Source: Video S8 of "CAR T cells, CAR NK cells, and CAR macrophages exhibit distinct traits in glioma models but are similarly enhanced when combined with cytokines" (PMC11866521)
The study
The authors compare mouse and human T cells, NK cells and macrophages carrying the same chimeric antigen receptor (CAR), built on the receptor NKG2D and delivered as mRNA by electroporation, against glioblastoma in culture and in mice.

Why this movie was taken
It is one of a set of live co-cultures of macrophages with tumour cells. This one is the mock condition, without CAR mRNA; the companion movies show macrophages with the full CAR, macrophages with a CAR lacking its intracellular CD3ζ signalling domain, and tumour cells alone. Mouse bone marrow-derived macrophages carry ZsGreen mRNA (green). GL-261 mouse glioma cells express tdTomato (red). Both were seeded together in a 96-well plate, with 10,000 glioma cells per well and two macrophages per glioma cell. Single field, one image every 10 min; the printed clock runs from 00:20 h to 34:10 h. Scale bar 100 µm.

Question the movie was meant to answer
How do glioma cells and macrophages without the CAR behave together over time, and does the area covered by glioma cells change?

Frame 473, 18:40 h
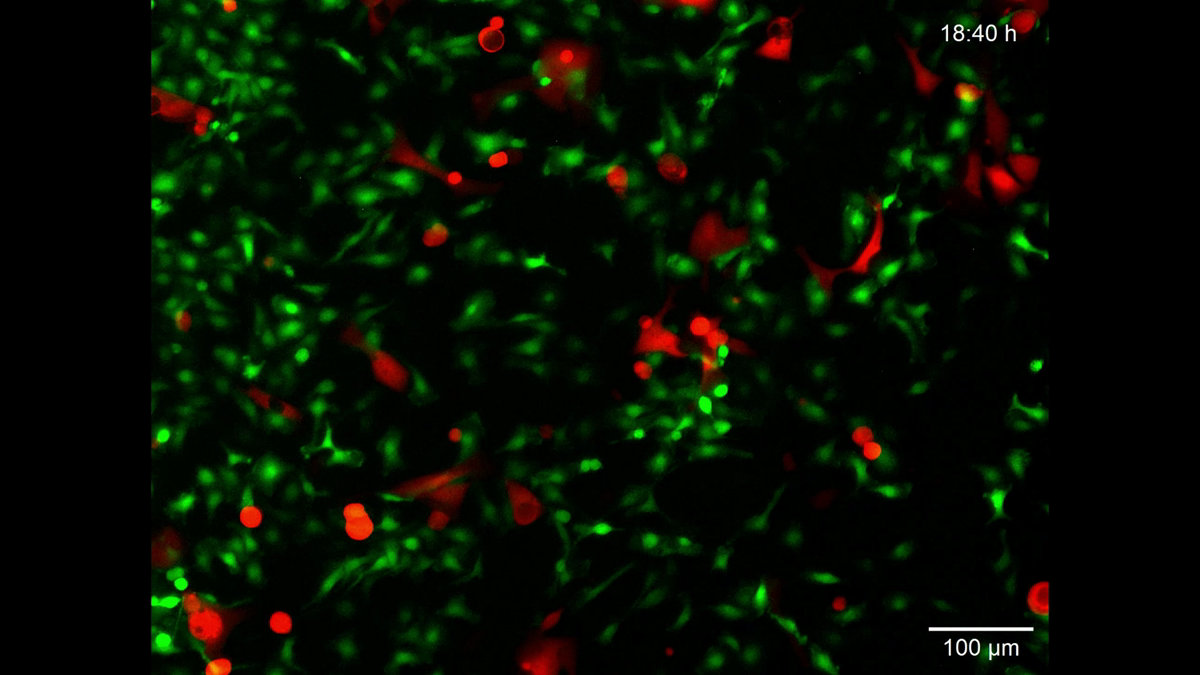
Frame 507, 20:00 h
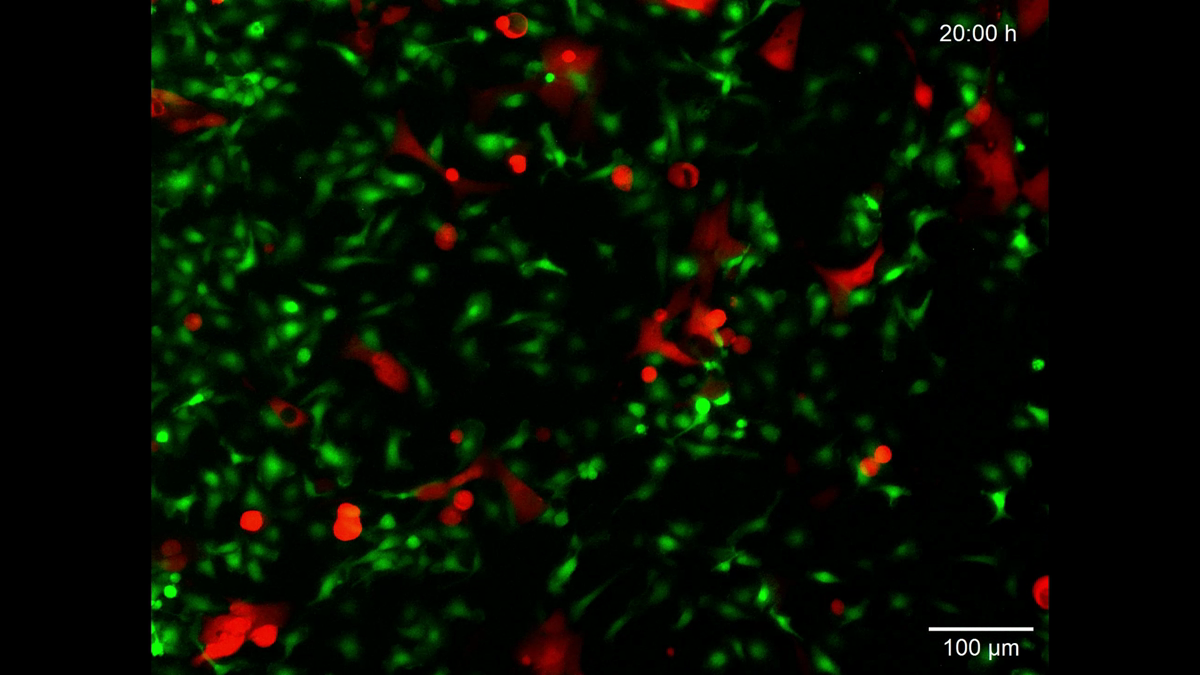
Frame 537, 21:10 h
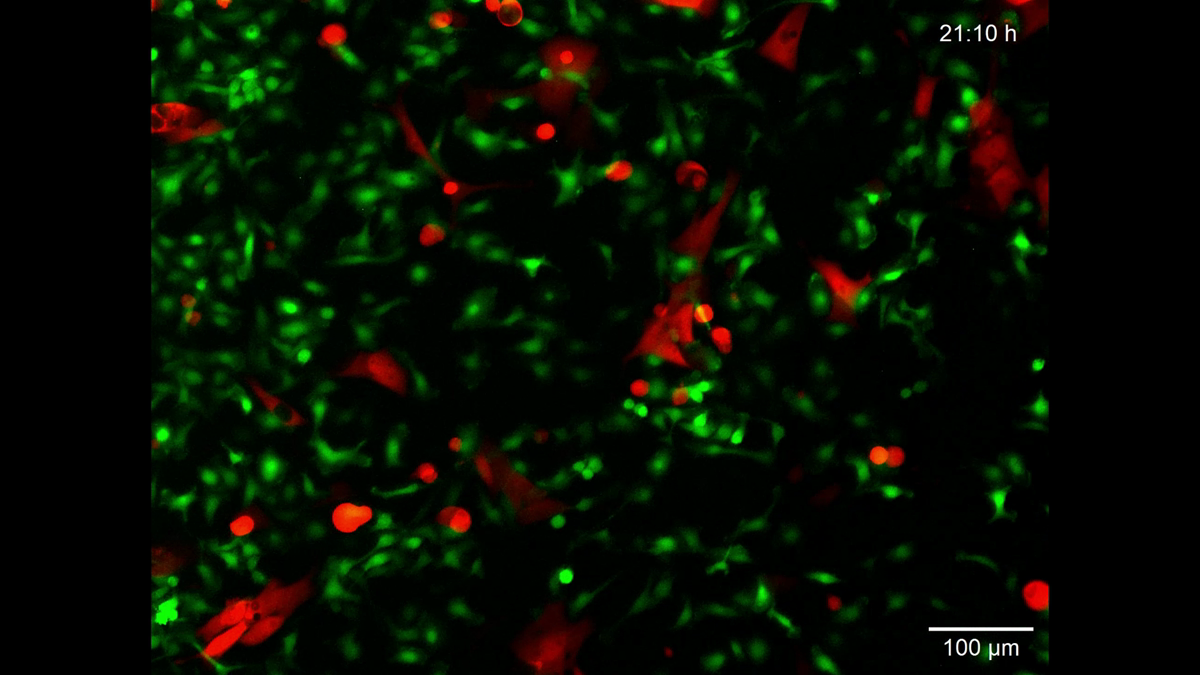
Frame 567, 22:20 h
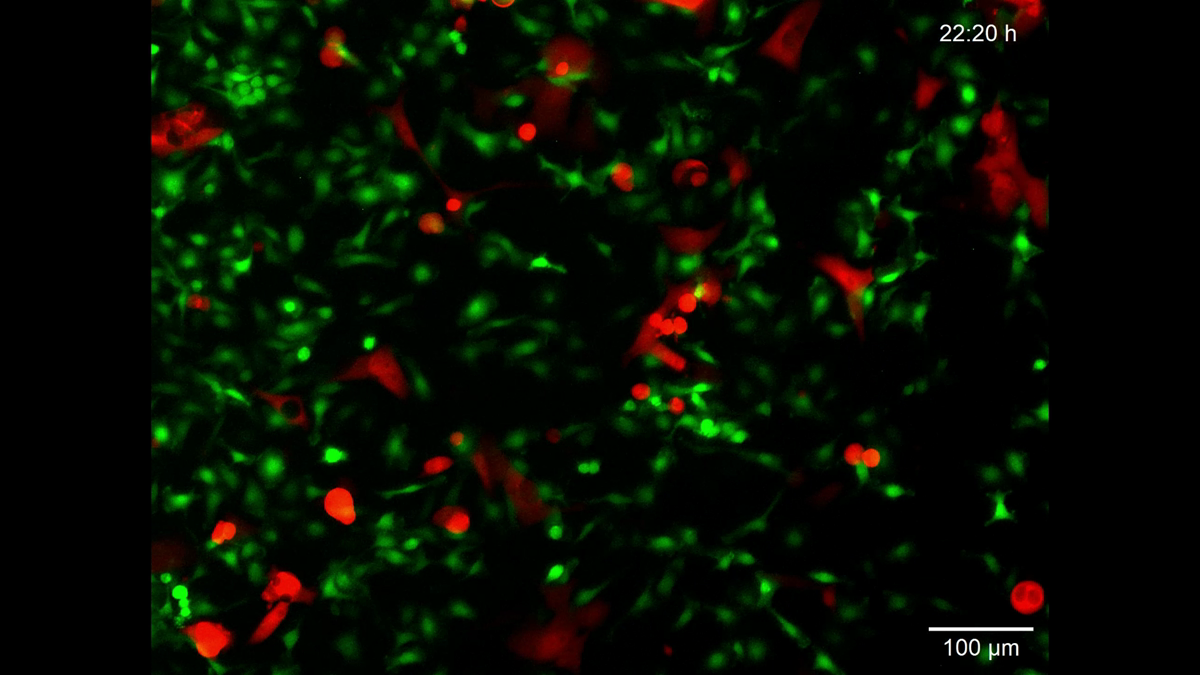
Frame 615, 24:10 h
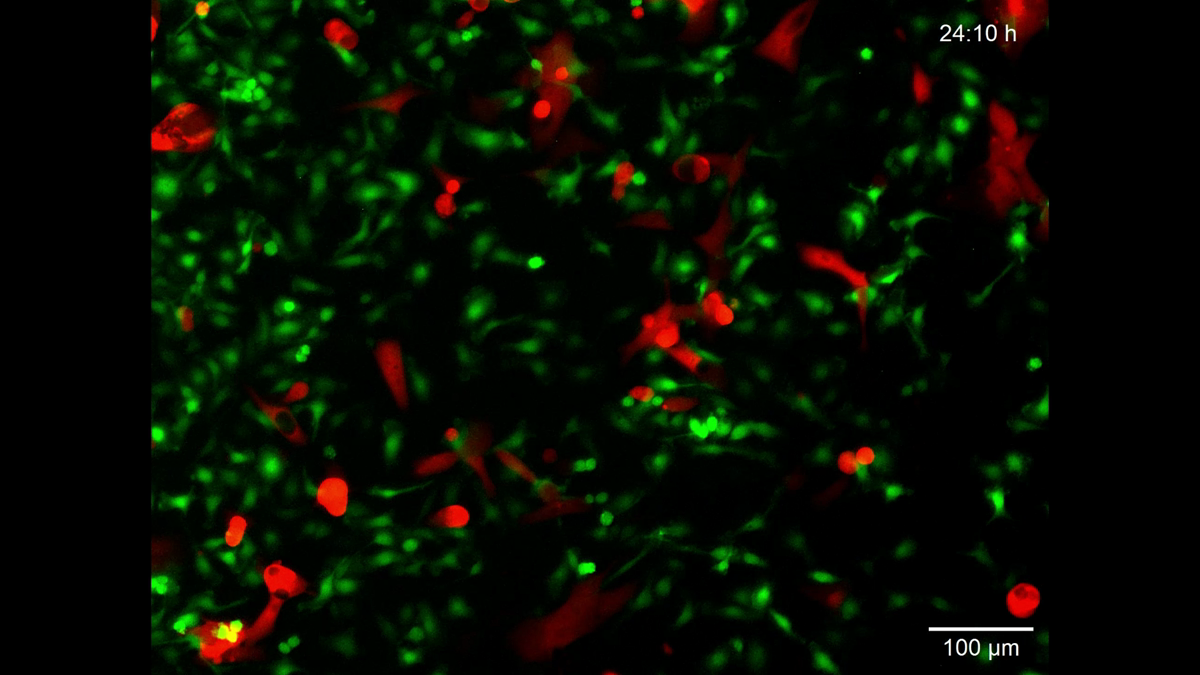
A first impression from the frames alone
A hollow glioma cell holding a smaller bright body survives for hours and then flattens. Frames: a large and a small round cell share one outline by 17:30 h, with an inner contour at 18:40-19:30 h. A dark slit opens by 20:00 h and becomes a crescent by 20:30 h, and a distinct smaller tdTomato-bright body lies in the space from about 20:40 h to 24:20 h. The outer cell then flattens into a sheet or spindle by 25:20 h. Established knowledge: a crescent-shaped host, vacuole and live inner cell are features of entosis, whose inner cell may die, divide or escape. Inference: here the inner body does not dim while visible and may have escaped when the host spread, which would link host re-adhesion to release. Overlying cells or a large macropinocytic vacuole would look similar in widefield.

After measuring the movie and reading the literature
One glioma cell apparently held inside another
In one event, two touching glioma cells become one rounded body with a dark space and a smaller bright body inside; when the outer cell flattens hours later the space closes around that body, and no separate cell is seen leaving.

The pattern is real, but it is one event, and the tests that would prove one cell inside another (z-sections, two-colour cells, a fluid tracer) cannot be run on this movie.

Seen: from about 14:40 to 17:00 h two round glioma bodies lie side by side, about 22 and 15 µm across. At 17:10-17:30 h they lose their separate outlines, with red signal and area nearly unchanged. Inner contours follow, a slit is clear at 19:40 h, and from about 20:40 h a bright disc lies in a dark space; profiles drop to about a fifth to a third of the neighbouring peaks.

Two parts of the first report change. A small body was visible before the merger, and still earlier a similar signal sat in one outline, so the pair may have been nested, stacked or newly divided. And the body did not vanish at 24:20 h: it is a disc in a black void at 24:50 h and an outlined disc at 25:10 h as the void closes, then blends into the flattened cell by about 26 h. Nothing is seen leaving. A persistent brighter patch arose from the outer arc while the disc was still visible.

The best reading is a transient homotypic cell-in-cell structure, about 50%. That the disc is the earlier small body is inferred; its identity could not be followed from 17:30 to 20:40 h. Against it, total signal later rose to 54-68k, and the hole detector never registered the target as a closed hole (0 of 76). The main rival is a giant vacuole with the cell's own centre bulging into it. It is serious because glioma cells with large voids and no discrete inner body are clear in this movie and 3 of 4 others, including tumour cells alone. Macrophages and CAR are therefore not needed for such voids. The full sequence appeared in 0 of 4 other movies.

The link between re-adhesion and release is not supported: of two hollow cells followed while spreading here, one closed its void, the other kept an empty void for hours, and neither showed a cell leaving.

In the passages and figure examined, the source paper reports confluence, lysis and cell counts. Survival and escape of entotic inner cells are established in epithelial lines. I found no direct glioma time-lapse precedent in a title-and-abstract search. What is left as new is a single apparent case in GL-261 with an unresolved ending.

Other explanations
1. A giant fluid vacuole in one cell, the 'inner body' being the host's own nucleus and cytoplasm bulging into it. About 0.33. For: large voids without a discrete inner body are clear in S8, S9, S10 and S11, some lasting more than 10 h, some multi-chambered; signet-like at 589-615; the disc ends where a spread cell's thick centre would be. Against: two bodies merged beforehand; disc plus separate thin rim at 623-631.

2. Cells overlapping or wrapped round each other, the void being a gap. About 0.15. For: a clump at this site since about 8 h; the bright arc becomes a persistent separate patch; a neighbouring glioma cell touches from frame 607; detector 0 of 76. Against: a rim that encloses the space for hours.

3. Unequal division with re-absorption, or cell fusion: not excluded, can overlap with the main reading. One outline before 14:30 h and the final blending fit.

4. Macrophage as the inner body: unlikely (<0.02); green over the disc is 0-12. Void green of 15-18 at 627-631 means a macrophage beneath the void is not excluded.

5. Imaging artefact: unlikely for the void, which persists over tens of distinct images. Focus seems to change at about 577-585.

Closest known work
NEAREST OPENED: PMC10907354 (passages), entosis review: an internalised cell can stay unchanged for more than 24 h and leave; cites Overholtzer et al. for 12-18% release in MCF7 and MCF10A. Same: a live homotypic inner cell with variable fate. Differs: epithelial lines. Left as new: at most one apparent case in GL-261 whose void closes on spreading, with the fate unresolved.
PMC7563411 (passages): inner cell can survive, divide or escape; discusses adhesion and BxPC3 in adherent culture.
PMC8534218 (passages): giant vacuole, crescent nucleus, survival for 12 h or longer, escape.
PMC5505699 (passages): mitotic rounding and de-adhesion drive entosis in adherent cells; mitosis is not shown here.
PMC5624876 (abstract opening only): five entosis stages in substrate-dependent A431 and MCF7; probably the closest experiment, not opened.
PMC4329815, PMC6335761, PMC3118192 (abstract openings only): methuosis and giant vacuoles, two in glioblastoma cells after compounds; the rival's closest known result.
Searches for glioma or GL-261 cell-in-cell gave no direct precedent in the openings seen: weak evidence of absence.

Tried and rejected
Automatic hole detector: found other voids but never the target (0 of 76 files) and also picked up gaps between spread cells, so its counts are not used as rates. First pair-split script failed and was repaired. Late bright patch as the escaped inner body: not supported, since disc and patch coexist at 637-641, though its size and signal resemble the small cell's. Component totals from frame 607 include a neighbour; cropped totals after flattening (51k falling to 45k at 641-679) include part of it, and from about 687 another bright cell, so conservation after flattening is untested. A bright cell merging over a sheet in S11 was not counted as a repeat: no void around a body is seen. An earlier wording that signet-ring cells occur in all five movies was narrowed: S4 shows none clearly.

